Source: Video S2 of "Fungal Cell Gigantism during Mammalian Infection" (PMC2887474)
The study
The authors infect mice through the trachea with C. neoformans, a yeast whose cell body is surrounded by a polysaccharide capsule. They recover unusually large fungal cells from the lungs and characterise them. They define giant cells as those more than 30 µm across, capsule included.

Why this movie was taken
It is part of the tests of what giant cells do once outside the host. Cells were isolated from mouse lungs about four weeks after infection, placed on Sabouraud agar at 30°C for about 18 h, then watched on the agar surface. The strain is not stated for this movie; most experiments used H99. It is a single light-microscopy view with no fluorescent marker. A camcorder filmed the live microscope preview on a computer screen, so resolution is low. Recording was continuous; the frame interval is not given, and there is no printed clock or scale bar.

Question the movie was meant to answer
Can a giant cell divide on agar and, if so, what happens to the daughter cell, where does it go and how fast?

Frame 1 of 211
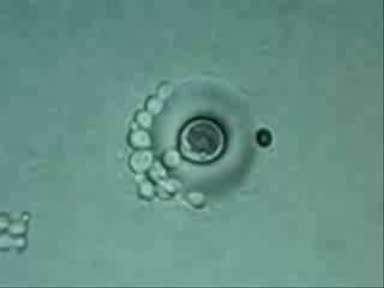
A Cryptococcus giant cell sits on nutrient agar about 18 hours after leaving the mouse lung, and it appears to be budding. Its thick-walled body holds dense, granular contents and lies inside a capsule more than twice its diameter, visible as a soft halo with a faint outer edge. The capsule is a highly hydrated gel, mainly of the polysaccharide glucuronoxylomannan, anchored to the cell wall. In other work, giant cells are polyploid yet produce daughters of ordinary size.

Budding yeasts direct secretion and wall synthesis to one site, pass a nucleus into the bud, build a septum and then digest part of it to release the daughter. Here a round cell about a third of the mother's diameter touches her wall within the capsule; it is probably a bud or a newly separated daughter, as a still image cannot show whether the septum has been cut.

Small cells line the capsule's edge on the same side, some with tiny buds of their own. They are probably earlier daughters and their progeny, suggesting repeated budding from one region, though neighbouring cells could have settled there. The movie tests whether the inner cell detaches, and how it crosses a gel that could hold it back or push it outward.

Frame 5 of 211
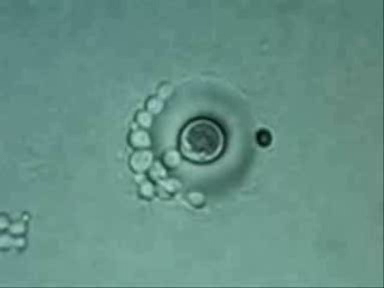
The giant cell and its presumed bud hold still over this short interval. The small cell keeps its size and stays against the mother's wall, and the cells along the capsule's edge keep their places. Bud growth depends on adding new wall and membrane, which in yeasts takes tens of minutes, so a few frames would not be expected to show it if they span only a short time.

The stillness does say something about mechanics: a loose cell in free fluid would probably jitter or drift, whereas this one is held, either by an uncut septum or by the surrounding polysaccharide gel. The frames cannot separate these two. The outer cells are equally steady, as expected for cells resting on agar or stuck to the capsule's margin, so any later movement of the inner cell alone could be read as its own displacement rather than drift of the whole group.

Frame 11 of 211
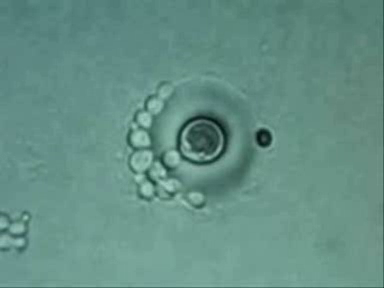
The giant cell, its presumed daughter and the row of small cells at the capsule's edge show no visible change. The inner cell neither swells nor parts from the mother's wall, and the capsule keeps its width, so there is no sign yet of release or of the gel rearranging around the daughter.

This extends the hold seen earlier without settling whether an uncut septum or the surrounding polysaccharide is responsible. If the septum is intact, the slow step is probably its enzymatic digestion, which could proceed at the contact site without changing the outline of either cell. If it is already cut, the gel must be stiff or sticky enough to keep the daughter in place. How the cell first moves, abruptly or by gradual creep, would help tell these apart.

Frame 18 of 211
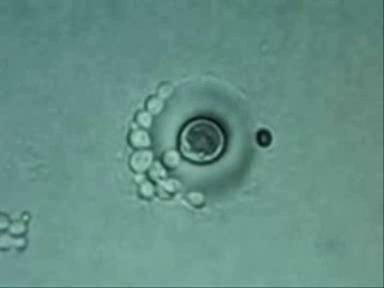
The giant cell still holds its presumed daughter against its wall, with no separation or growth that stands out from frame-to-frame variation. The capsule and the cells along its edge are also unchanged, so neither release nor any push through the gel is visible yet.

The daughter is already round and close in size to many of the cells at the capsule's margin. If those are earlier daughters, this one has probably finished most of its growth, and what remains is likely to be separation rather than enlargement. Completing the septum and digesting it would take place in the narrow contact zone, which this low-resolution view cannot resolve. A daughter that has already been cut free but is still gripped by the polysaccharide would look the same, so the stillness does not favour either explanation.

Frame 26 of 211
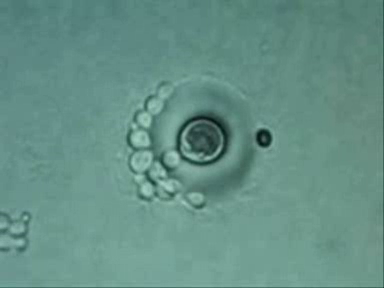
The daughter remains held at the giant cell's wall, with no visible separation, growth or rotation. The capsule and the cells along its edge are also unchanged, so the interval adds waiting time but does not show whether the septum or the gel is holding the daughter.

The standing arrangement gives a hint about what may follow. Most of the small cells lie at the capsule's margin, a few crowd slightly inward near the daughter, and the rest of the gel is empty. If the marginal cells did come from this mother, daughters probably spend little time crossing the polysaccharide compared with the time spent attached, otherwise more would be caught partway. That would favour a long attachment followed by a quick exit. The alternative, that neighbouring cells settled against a capsule they could not enter, would leave the same empty zone, so only seeing this daughter move can decide.

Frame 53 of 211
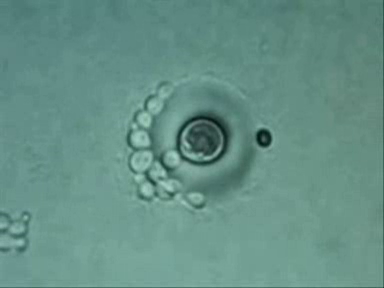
The giant cell still holds its daughter at the same point on its wall. Any difference in the daughter's size or in the contact zone is no larger than the variation between neighbouring frames, and the capsule keeps its extent, so neither release nor gel movement is visible a quarter of the way through the recording.

The small cells at the capsule's edge offer a rough biological clock. In other work, ordinary C. neoformans mothers in Sabouraud broth at 37°C made a daughter about every 1.3 hours (PMC7957021); the pace on agar at 30°C is probably of that order, so a small bud should enlarge noticeably within tens of minutes. The tiny buds on these cells show no clear growth either, so the elapsed time is probably short compared with a cell cycle, unless those cells have paused. The daughter's lack of growth therefore does not prove it is fully grown, and its steady attachment may be only a brief part of the separation process.

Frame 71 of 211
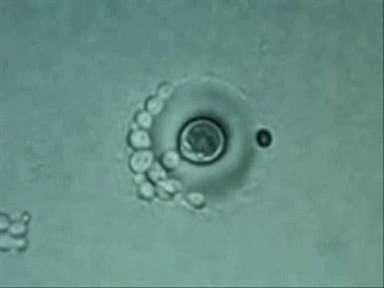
The giant cell still keeps its daughter close to its wall, and release has not clearly begun. The daughter may lie very slightly farther out from the mother now, but the difference is a tiny fraction of its diameter and close to the limit set by flicker and resolution. Its size is unchanged, and the mother and the cells at the capsule's edge stay put.

If the shift is real, the daughter is moving by displacement rather than growth. A septum being digested could let it ease outward before the last link breaks. A daughter already cut free could instead be creeping through polysaccharide that gives way slowly, perhaps pushed by swelling or elastic recoil of the gel around it. C. neoformans yeast cells have no flagella, so any push must come from such forces rather than swimming. Continued outward movement would confirm that separation has started; a return to the wall would rule this hint out.

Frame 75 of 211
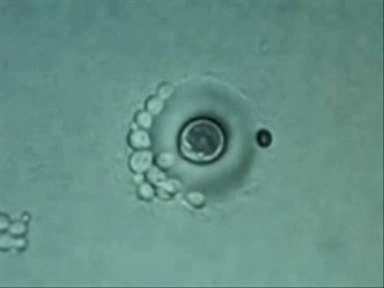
The giant cell has released its daughter. The small cell jumps outward by about a quarter of its own diameter in a single step, opening a narrow gap from the mother's wall. The picture does not refresh again in this interval, so whether the daughter has stopped cannot be judged. The nearest inner cell, which lay across the daughter's outward path, shifts outward and changes outline in the same step, and two small cells beyond it also move out slightly, so the push passes through the cluster. The mother seems to shift the opposite way by about 3% of a daughter's diameter, close to the measuring limit, as a push acting between the two cells would produce.

A long hold followed by a sudden jump fits a last septal link giving way under stored force better than slow creep through polysaccharide. Turgor bulging the freshly exposed walls could supply the push, as in fission yeast, or capsule gel compressed around the daughter could recoil; the movie cannot separate these. The daughter's softer, flatter outline probably means that it was moving while imaged, tilted or left focus.

The daughter heads toward older cells, which strengthens the idea that the marginal cells are earlier offspring.

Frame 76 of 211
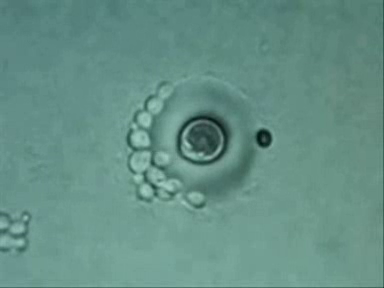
The freed daughter is still travelling outward through the giant cell's capsule. Since the last fresh picture it has moved roughly another quarter of its diameter, widening the gap from the mother's wall to about half a daughter's width and bringing it nearly against a large marginal cell. Its outline is compact again, so the flatter look was probably motion smear, not tilting.

Movement that continues after contact with the mother is lost suggests that something besides a snapping septum is acting. Turgor-driven bulging of the walls could give only a short initial kick, and a cell this small in a viscous gel should lose momentum almost at once. Elastic recoil or swelling pressure of the polysaccharide, closing in behind the daughter, is therefore a likelier source of the later push, though the gel's own motion is not visible. The daughter's path is tilted away from the straight outward line from the mother's centre, on which the nearest inner cell lies, so that neighbour has probably deflected it. The mother and marginal cells barely shift further.

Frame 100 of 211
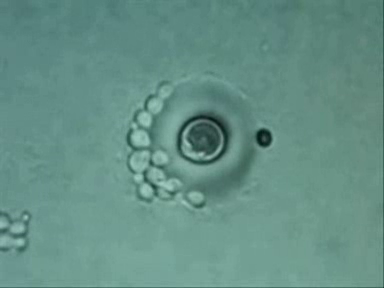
The daughter has nearly come to rest in the giant cell's capsule, against or almost against the large marginal cell. After two steps of about a quarter of its diameter each, it gains only about another fifth over these 24 frames, most of it early on, and its later changes are within flicker. Its size shows no growth, so this is displacement.

This fast-then-slow course fits a brief release of stored stress in a viscoelastic gel: the polysaccharide, or the cell walls at the cut septum, pushes hard at first and the push fades as the stress relaxes. It weakens my earlier suggestion of a lasting push from swelling gel. Alternatively, a push may persist but be balanced by the marginal cells and by gel compressed between them. The large marginal cell yields a little as the daughter closes on it, by a few hundredths of the daughter's diameter, so some force does reach it.

The daughter does not spring back, so separation is probably complete. It has become an inner member of the marginal cluster, supporting an origin of those cells by repeated budding and outward expulsion.

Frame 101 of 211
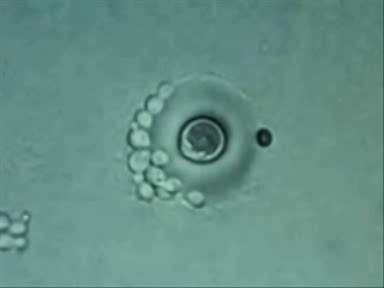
The freed daughter stays where it came to rest, beside the large marginal cell, and neither it, the giant cell nor the marginal cells move by more than flicker over this single frame. At the peak of its release the daughter crossed about a quarter of its diameter between one fresh picture and the next, so the pushing force has by now either faded or been balanced by its neighbours and the surrounding gel.

The capsule between mother and daughter looks continuous, with no visible track along the daughter's path. The polysaccharide has probably closed in behind it, as a soft, hydrated gel could, although the low contrast could hide a furrow. The mother's wall keeps a slight point at the vacated site. It was already there while the daughter was attached and has not grown, so it is not a new bud; in ordinary C. neoformans the wall at the budding pole also becomes pointed (PMC7957021). The absence of a new bud is expected so soon after separation, because building a bud takes far longer than the release did.

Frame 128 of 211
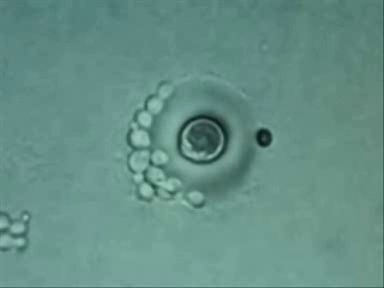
The freed daughter stays at rest beside the large marginal cell. Any outward creep over these 27 frames is only a few hundredths of its diameter, within flicker, and the giant cell, capsule edge and marginal cells also hold still. The force that expelled the daughter has therefore faded or is balanced, and the lack of any rebound toward the mother further supports complete separation.

The daughter has stopped just inside the row of older cells rather than at the capsule's outer edge, so one release did not carry it all the way out of the polysaccharide here. Neighbours or compressed gel probably blocked it. If the marginal cells are earlier daughters, the first ones may have met an empty path and travelled farther, while later ones stack up behind them, which would explain the second, inner layer of cells. The mother's wall shows no new bud yet, so this idea remains untested.

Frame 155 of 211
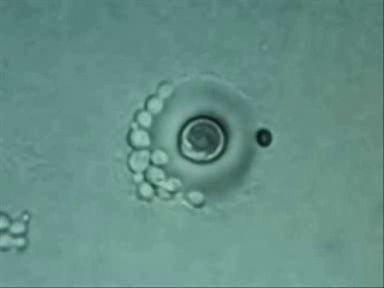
The freed daughter stays parked beside the large marginal cell, and the giant cell, its capsule and the older cells also hold still. No second daughter is emerging, and no bud is visible where the last one left.

This stillness helps in reading the start of the movie. The daughter has parted from its mother, yet it sits as steadily as it did at her wall, so polysaccharide, contact with its neighbours or the agar surface can hold a loose cell without a septum. Its stillness before release was therefore no evidence that the septum was intact. The case for a link giving way rests on the sudden start of the movement. A cut daughter gripped by compressed gel that abruptly yielded remains possible.

The outward displacement also persists with no sign of recoil, so the gel around the daughter has probably rearranged or relaxed rather than storing a force able to push it back.

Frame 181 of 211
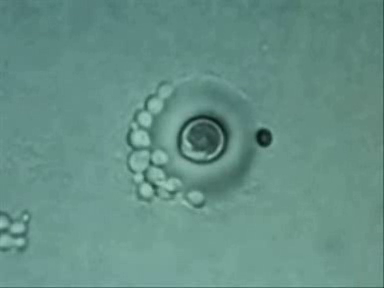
The freed daughter remains parked beside the large marginal cell, and the mother and older cells also hold still. There is no further creep, recoil or new bud, so the separation looks stable over this span.

The resting arrangement suggests a difference between mother and offspring. The daughter and the marginal cells sit almost wall to wall, leaving little room for capsule between them, while the mother keeps her broad halo. In other work, rich Sabouraud medium favours small capsules and conditions in the lung favour large ones. The mother is therefore probably still wearing polysaccharide built in the mouse, whereas cells budded on agar have made only a thin coat, although a thin, transparent layer could go unseen here.

If so, the gel that the daughter moved through was mainly her mother's, and a thin coat of her own would have added little to her size or drag on the way out.

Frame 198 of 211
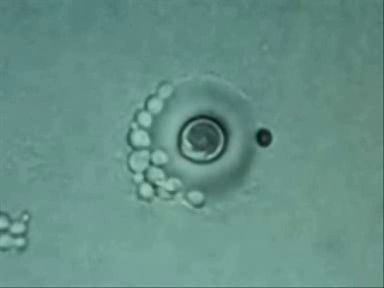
The freed daughter, the mother and the older cells show no movement beyond flicker, and no new bud has appeared. The separation therefore looks stable, and the daughter's whole net move, about three-quarters of her own diameter, came mostly from a short burst.

That move went toward the one side where small cells line the capsule, while the rest of the rim has no such row, though it was tilted away from the straight outward line, probably by the neighbour in the way. In other work on ordinary-sized C. neoformans, successive daughters bud from the same region of the mother (PMC7957021), and the bud leaves through a tunnel-like opening in the parent's capsule (PMC6779390). If the giant cell does the same, repeated budding at one site would probably send daughters along a similar route and build up this one-sided cluster. The movie shows no tunnel, and I noted earlier that the capsule looks continuous, but a soft channel could close or have too little contrast to see. One release agrees with this idea without proving a fixed site.

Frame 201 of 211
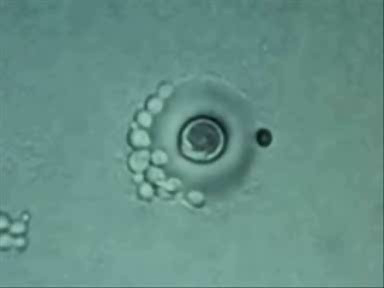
The freed daughter, the giant cell and the older cells show no movement or growth beyond flicker over these three frames, and no new bud is visible.

The mother's condition well after the release is informative. She keeps her size and outline, including the slight point at the old bud site, and the daughter is also still plump, so neither cell seems to have lost turgor when they parted. In other budding yeasts, new wall seals both sides of the septum before enzymes digest the layer between them. An intact mother and daughter fit that order here, and argue against a tear that left an open wound in either wall, although a small leak that quickly healed could be missed.

A pale crescent inside the mother's wall faces the old bud site. It now looks broader and smoother than before the release, so her contents may have shifted slowly while her wall stayed still. It could be a vacuole, displaced cytoplasm or a refraction effect, the picture has brightened slightly overall, and without a label the change cannot be tied to budding.

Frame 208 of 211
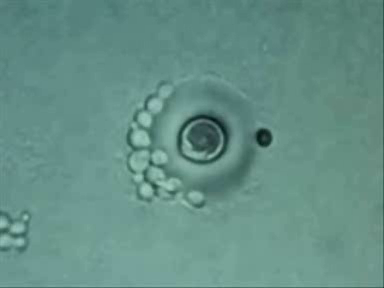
The freed daughter, the giant cell and the older cells again show no movement or growth beyond flicker, and the mother has no visible new bud. The recording therefore closes on a stable separation, with one release seen and the budding that preceded it inferred.

The division was strikingly unequal. The daughter is about a third of the mother's body diameter, so if both are roughly spherical she took only about one twenty-seventh of the mother's volume. A mother losing so little could probably bud many times without shrinking, which fits her unchanged size and the number of small cells beside her, though their parentage was not filmed. In other work, giant cells resist engulfment by phagocytes, so shedding ordinary-sized daughters may let a cell too big to spread seed new infection; that is a guess from agar. Without a known frame interval, the burst is fast only relative to the long hold, and gives no absolute speed.

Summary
A Cryptococcus giant cell from mouse lung releases an ordinary-looking daughter into its own capsule on agar. Budding yeasts build a bud at one site, close it with a septum and digest the septum to part; here those steps are inferred. From frame 1 to frame 72 the daughter, about a third of the mother's body diameter, stays at her wall. In frame 73 it has jumped outward, and by frame 76 it is clearly detached. It slows by frame 100 and remains beside the large marginal cell through frame 208. Its total move is roughly three-quarters of its diameter, mostly in a short burst, without growth or recoil toward the mother. The mother keeps her size and shows no new bud; she shifts only a few hundredths of a daughter's diameter, away from the daughter. The abrupt start fits a last septal link or gripping gel giving way, with turgor or compressed polysaccharide probably supplying the push. Marginal cells and gel probably stop it. No frame interval is given, so times are frame numbers only.

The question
The movie answers partly. It clearly shows separation: the daughter touches the mother's wall in frames 1 and 26, has a gap in frame 76, and stays apart in frames 155 and 208. Division is well supported, but bud formation and nuclear division were not filmed. The daughter goes outward to the small cells lining the capsule and stops just inside them, without leaving the capsule area. Speed is only relative: about a quarter of its diameter at frame 73, another quarter at frame 76, then about a fifth over the next 24 frames. The picture refreshes only every two or three frames, so these steps are not one-frame speeds. If the whole cell with capsule exceeds 30 µm, the daughter moved at least about 3 µm; speed per second cannot be given.

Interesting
The daughter's neighbours yield. At frame 73 the adjacent inner cell shifts outward and changes outline, two small cells beyond it move slightly, and the large marginal cell then eases outward by several hundredths of the daughter's diameter. Force probably passes through cell contacts or gel, though focus contributes to the outline change. Confidence is moderate; tracking cells and capsule-bound beads at a known frame rate would test it.

The daughter's path is tilted by about a third of a right angle from the straight outward line, away from the inner cell lying on that line, and it settles toward the groove between two marginal cells. Neighbours may steer where offspring pack. Confidence is moderate, from one deflection; comparing releases with and without neighbours would test it.

Release is not always abrupt. In the study's companion movies one daughter jumps about its own diameter within a few frames, whereas another creeps outward with increasing speed over many frames before parting. The balance between link strength and gel resistance may differ between buds. Confidence is low, from single events; filming many releases at a known rate would test it.

Small cells line only one side of the capsule, the side the daughter enters. Repeated budding at a fixed site, as in ordinary cells (PMC7957021), or a softened capsule route, could explain this; so could settling cells. The mother's wall keeps a slight point at the vacated site, as a lasting budding pole might. Confidence is low. Time-lapse from single giant cells, with chitin-stained bud scars and labelled capsule antibody, would distinguish these.

